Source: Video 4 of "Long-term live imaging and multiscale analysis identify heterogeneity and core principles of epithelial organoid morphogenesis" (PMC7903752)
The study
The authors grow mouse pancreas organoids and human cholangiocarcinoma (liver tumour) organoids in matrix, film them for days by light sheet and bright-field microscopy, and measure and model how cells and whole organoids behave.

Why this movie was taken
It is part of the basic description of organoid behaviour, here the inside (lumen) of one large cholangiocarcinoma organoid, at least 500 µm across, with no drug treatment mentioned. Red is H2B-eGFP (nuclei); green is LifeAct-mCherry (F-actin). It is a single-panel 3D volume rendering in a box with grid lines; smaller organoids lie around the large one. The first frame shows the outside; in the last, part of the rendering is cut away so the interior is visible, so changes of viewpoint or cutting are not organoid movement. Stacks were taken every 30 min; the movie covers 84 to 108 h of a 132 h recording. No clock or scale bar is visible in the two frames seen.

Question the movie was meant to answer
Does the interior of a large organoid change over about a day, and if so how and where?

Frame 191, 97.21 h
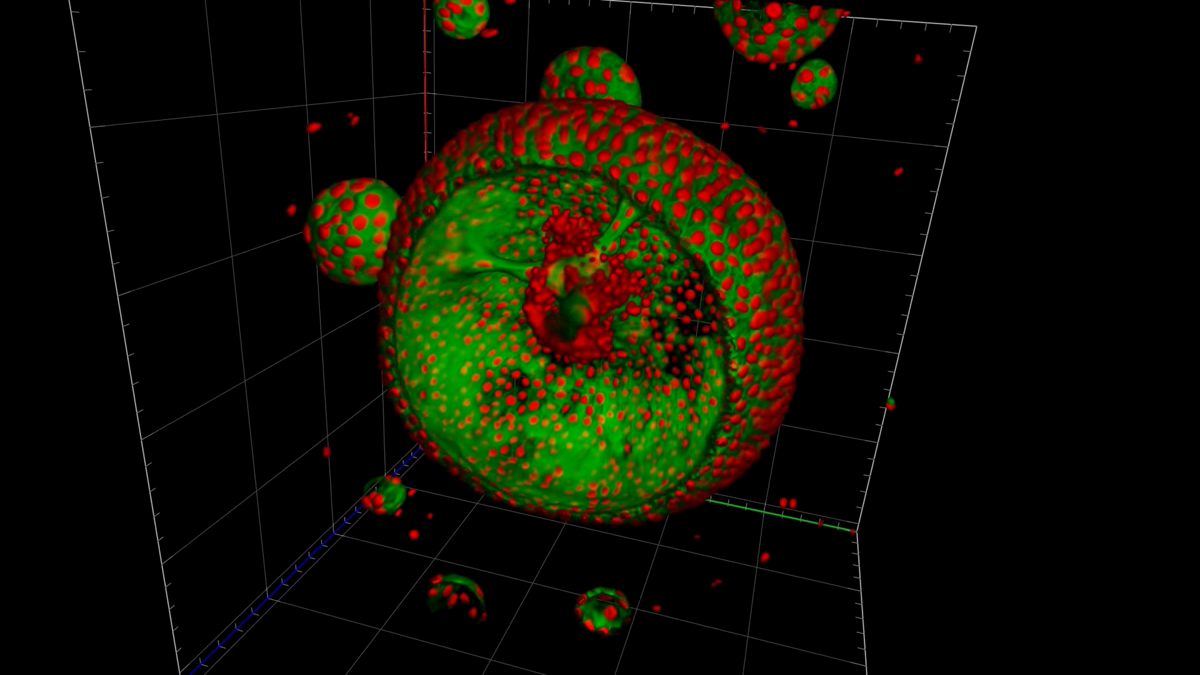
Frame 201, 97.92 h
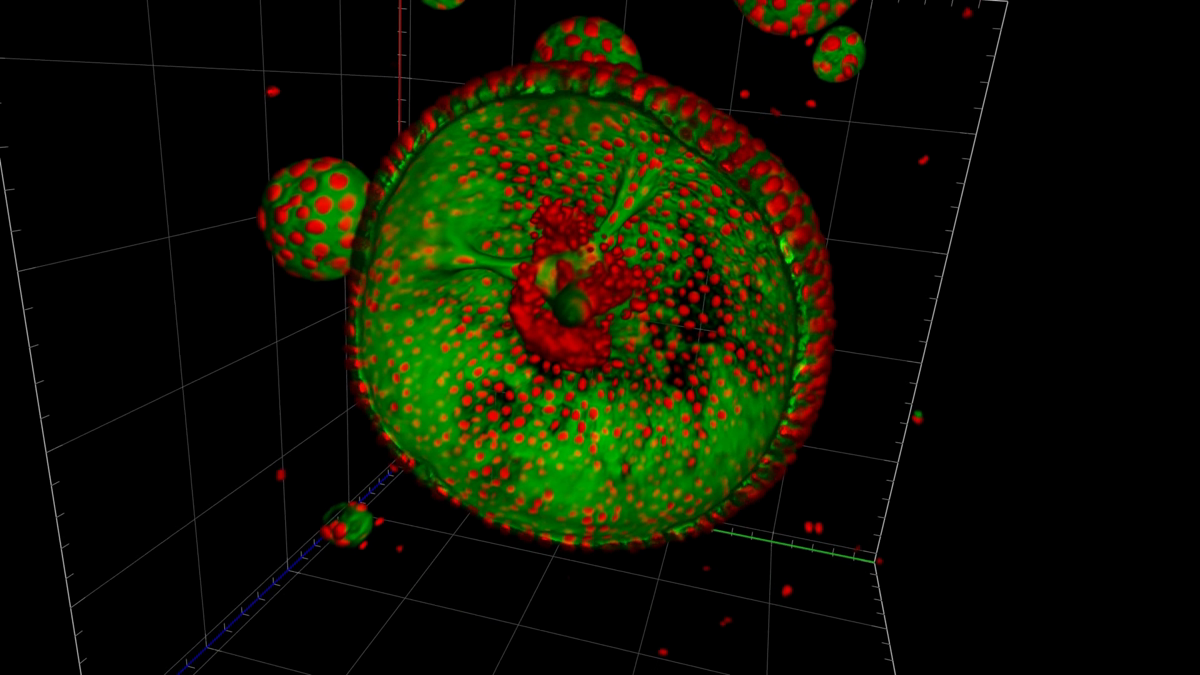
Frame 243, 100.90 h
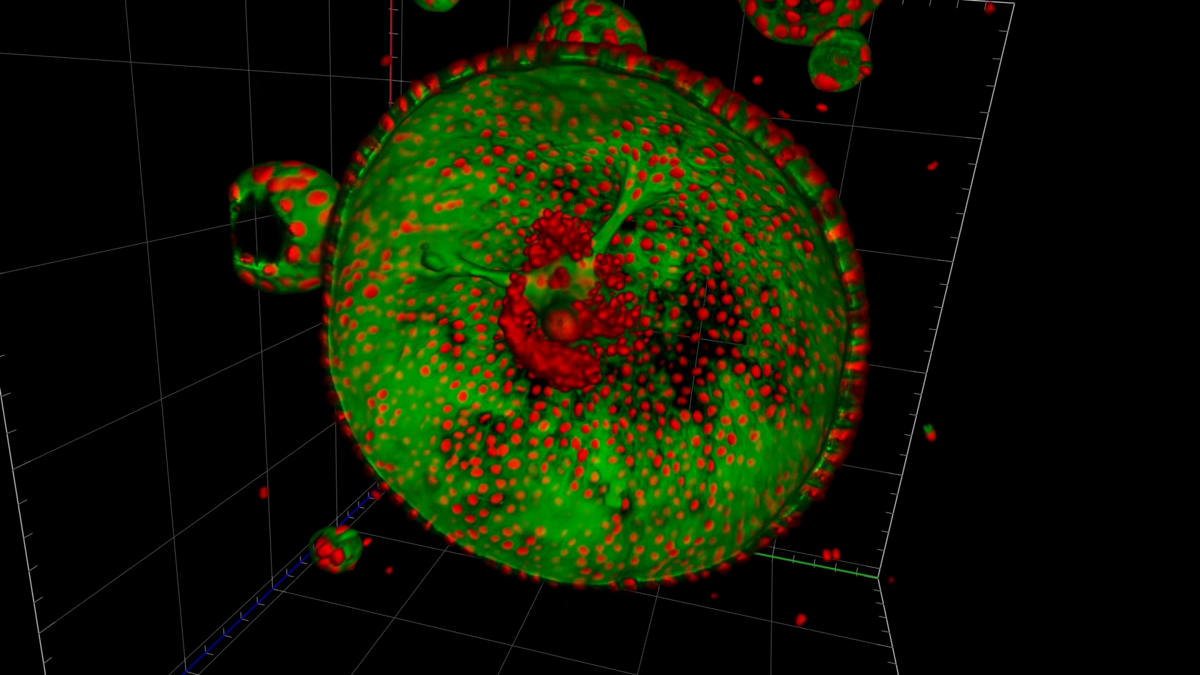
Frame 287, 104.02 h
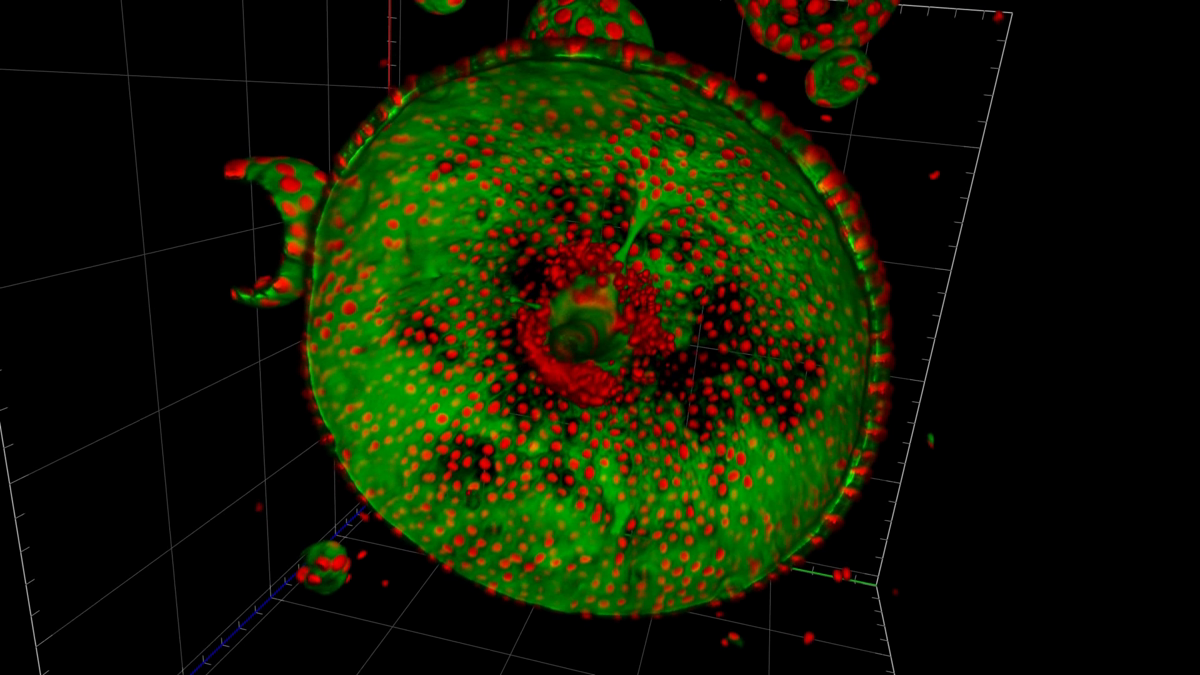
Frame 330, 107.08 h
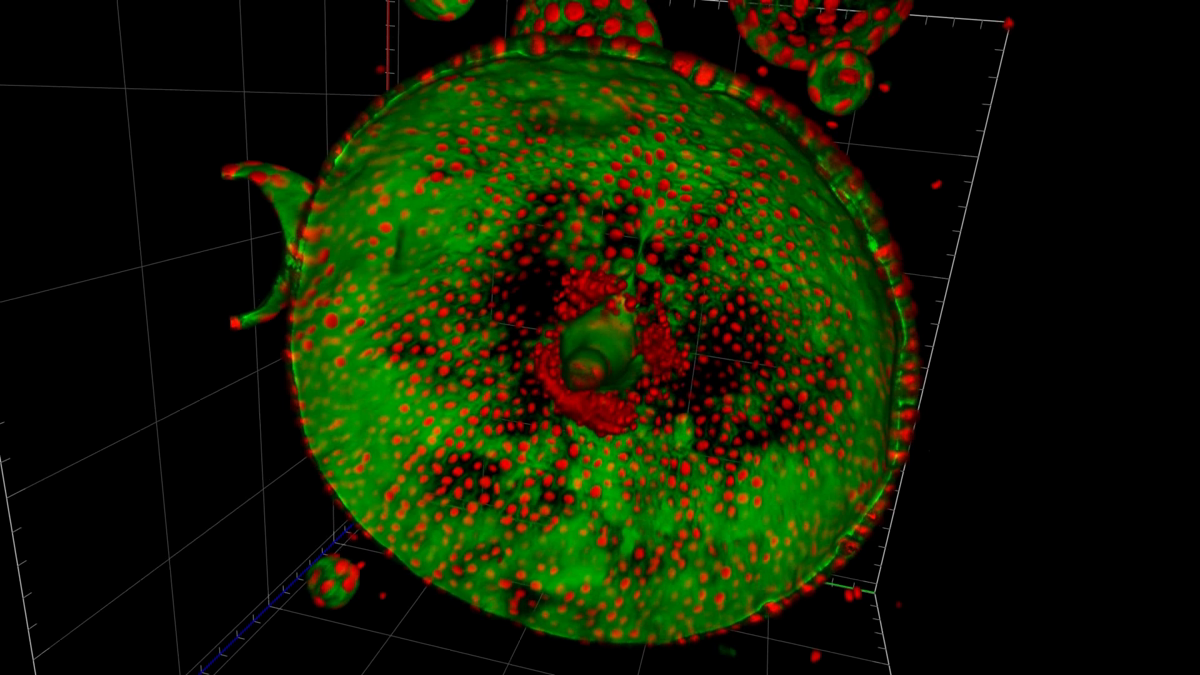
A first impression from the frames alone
An internal tissue bridge thins, beads, parts mid-span and retracts while the organoid swells. Seen: a broad-based ridge (about 98 h) becomes a slim strand with a looped foot (100.4-102.5 h). By about 103 h it is interrupted, with a stub on the column and a foot on the wall facing each other. The stub is gone by about 105.9 h. The cut is stationary and both ends remain in view, so removal by the cut is unlikely. Inference: walls moving apart stretch the bridge until it fails, possibly with actomyosin-driven necking and retraction. Lumen remodelling by bridge rupture inside an intact cyst is not mentioned in the background.

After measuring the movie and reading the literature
Tissue strand inside a tumour organoid snaps
Inside one growing liver-tumour organoid, a strand of tissue crossing the cavity thins over hours, parts in the middle and disappears, which the authors already describe and picture.

What is missing comes first. This film has no force, myosin or raw-voxel readout, so why the strand fails cannot be tested here. What can be tested is whether it fails.

It does, in one of the two strands visible in one opened cholangiocarcinoma organoid. A broad ridge joining the central column to the left wall becomes slim, then beaded, and at frame 266 it is parted. The two tips separate over five successive stacks, with a projected gap of about 17, 30, 49, 55 and 68 px read by eye. The wall foot recedes. The column stub keeps its length for about seven stacks, then goes. The other strand only thins to a thread that flickers across the display limit. A pillar of the same organoid in Video 5 narrows to a hairline without a proven break, and a fusing pair in Video 3 opens its septum by a hole instead. There is thus no independent repeat.

The hours given with the movie are wrong. The opening rotation returns to the same nuclei, although four frame pairs within it correlated poorly and were not inspected. Thirty-one stack changes follow. Counting 30 min each from 84.0 h puts the break at 90.5-91.0 h. The paper's uncut projection shows two facing tips at 91.0 h, after an intact strand at 88.5 h, which both supports this clock and rules out the rendering cut. It assumes the two views are mirrored.

Swelling that pulls the strand apart is plausible but only partly supported. The silhouette grew about 10% before the break, though the view drifts, so some of this may be camera. Against stretch, the projected strand did not lengthen, about 100 to 90 px, and the stub did not spring back. Active necking or cells moving into the wall fit as well. In small cysts, pressure does break junctions between lumens, but those are septa.

The finding is already in the source paper: its text, this movie's legend, its definitions file and Figure 2 report retraction and rupture of duct-like structures in this organoid. Figure 1 and Figure S5 add nothing on it. What remains is a description of unequal loss of the two ends of one strand. It scores low.

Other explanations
1. Rendering cut removes the strand: both ends in view, uncut projection shows the break. View drift is real, but cannot explain that. About 1%.
2. Thread below the display threshold: this does happen in this movie for the second strand. Against it here: the gap grows over five stacks and the projection shows two tips. About 3%; the exact break could be a stack off.
3. Active necking, retraction, or cells leaving for the wall layer (authors: 'cells migrating into one connected monolayer'). For: foot shortens, no lengthening seen. Against: no myosin, force or cell-track data. About 45%, compatible with tension.
4. Cell death in the strand: small bright nuclei lie round the column, none shown to come from the strand. About 10%, untested.

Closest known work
Nearest: PMC7903752 (source, opened in passages): same organoid and rupture. Left as new: only gap and stub measurements from one strand.
PMC12238380 (opened in passages): lumens in MDCK and pancreatic spheres fuse mainly through luminal pressure, by breaking junctions between them; small cysts with septa, not a strand across a large lumen.
PMC8329733 (opened in passages): apical bulkheads across hepatocyte lumens, formed by adjacent cells; different structure.
Abstract only: PMC9928582 (epithelial fusion topology), PMC13436786 (necking model), PMC10706262 (vascular pillars).

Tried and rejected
Cut removal: rejected by the uncut projection. Display flicker: rejected for this strand, present in the second. Supplied times: rejected. Stationary camera: rejected. Clear rupture of the Video 5 pillar: not established. Automatic waist segmentation was not attempted, because the strand lies on a wall of similar green. The first box-edge check gave nothing usable; of five grid points in the second, two were blank and one matched poorly. One correlation run gave no printed result and was replaced.

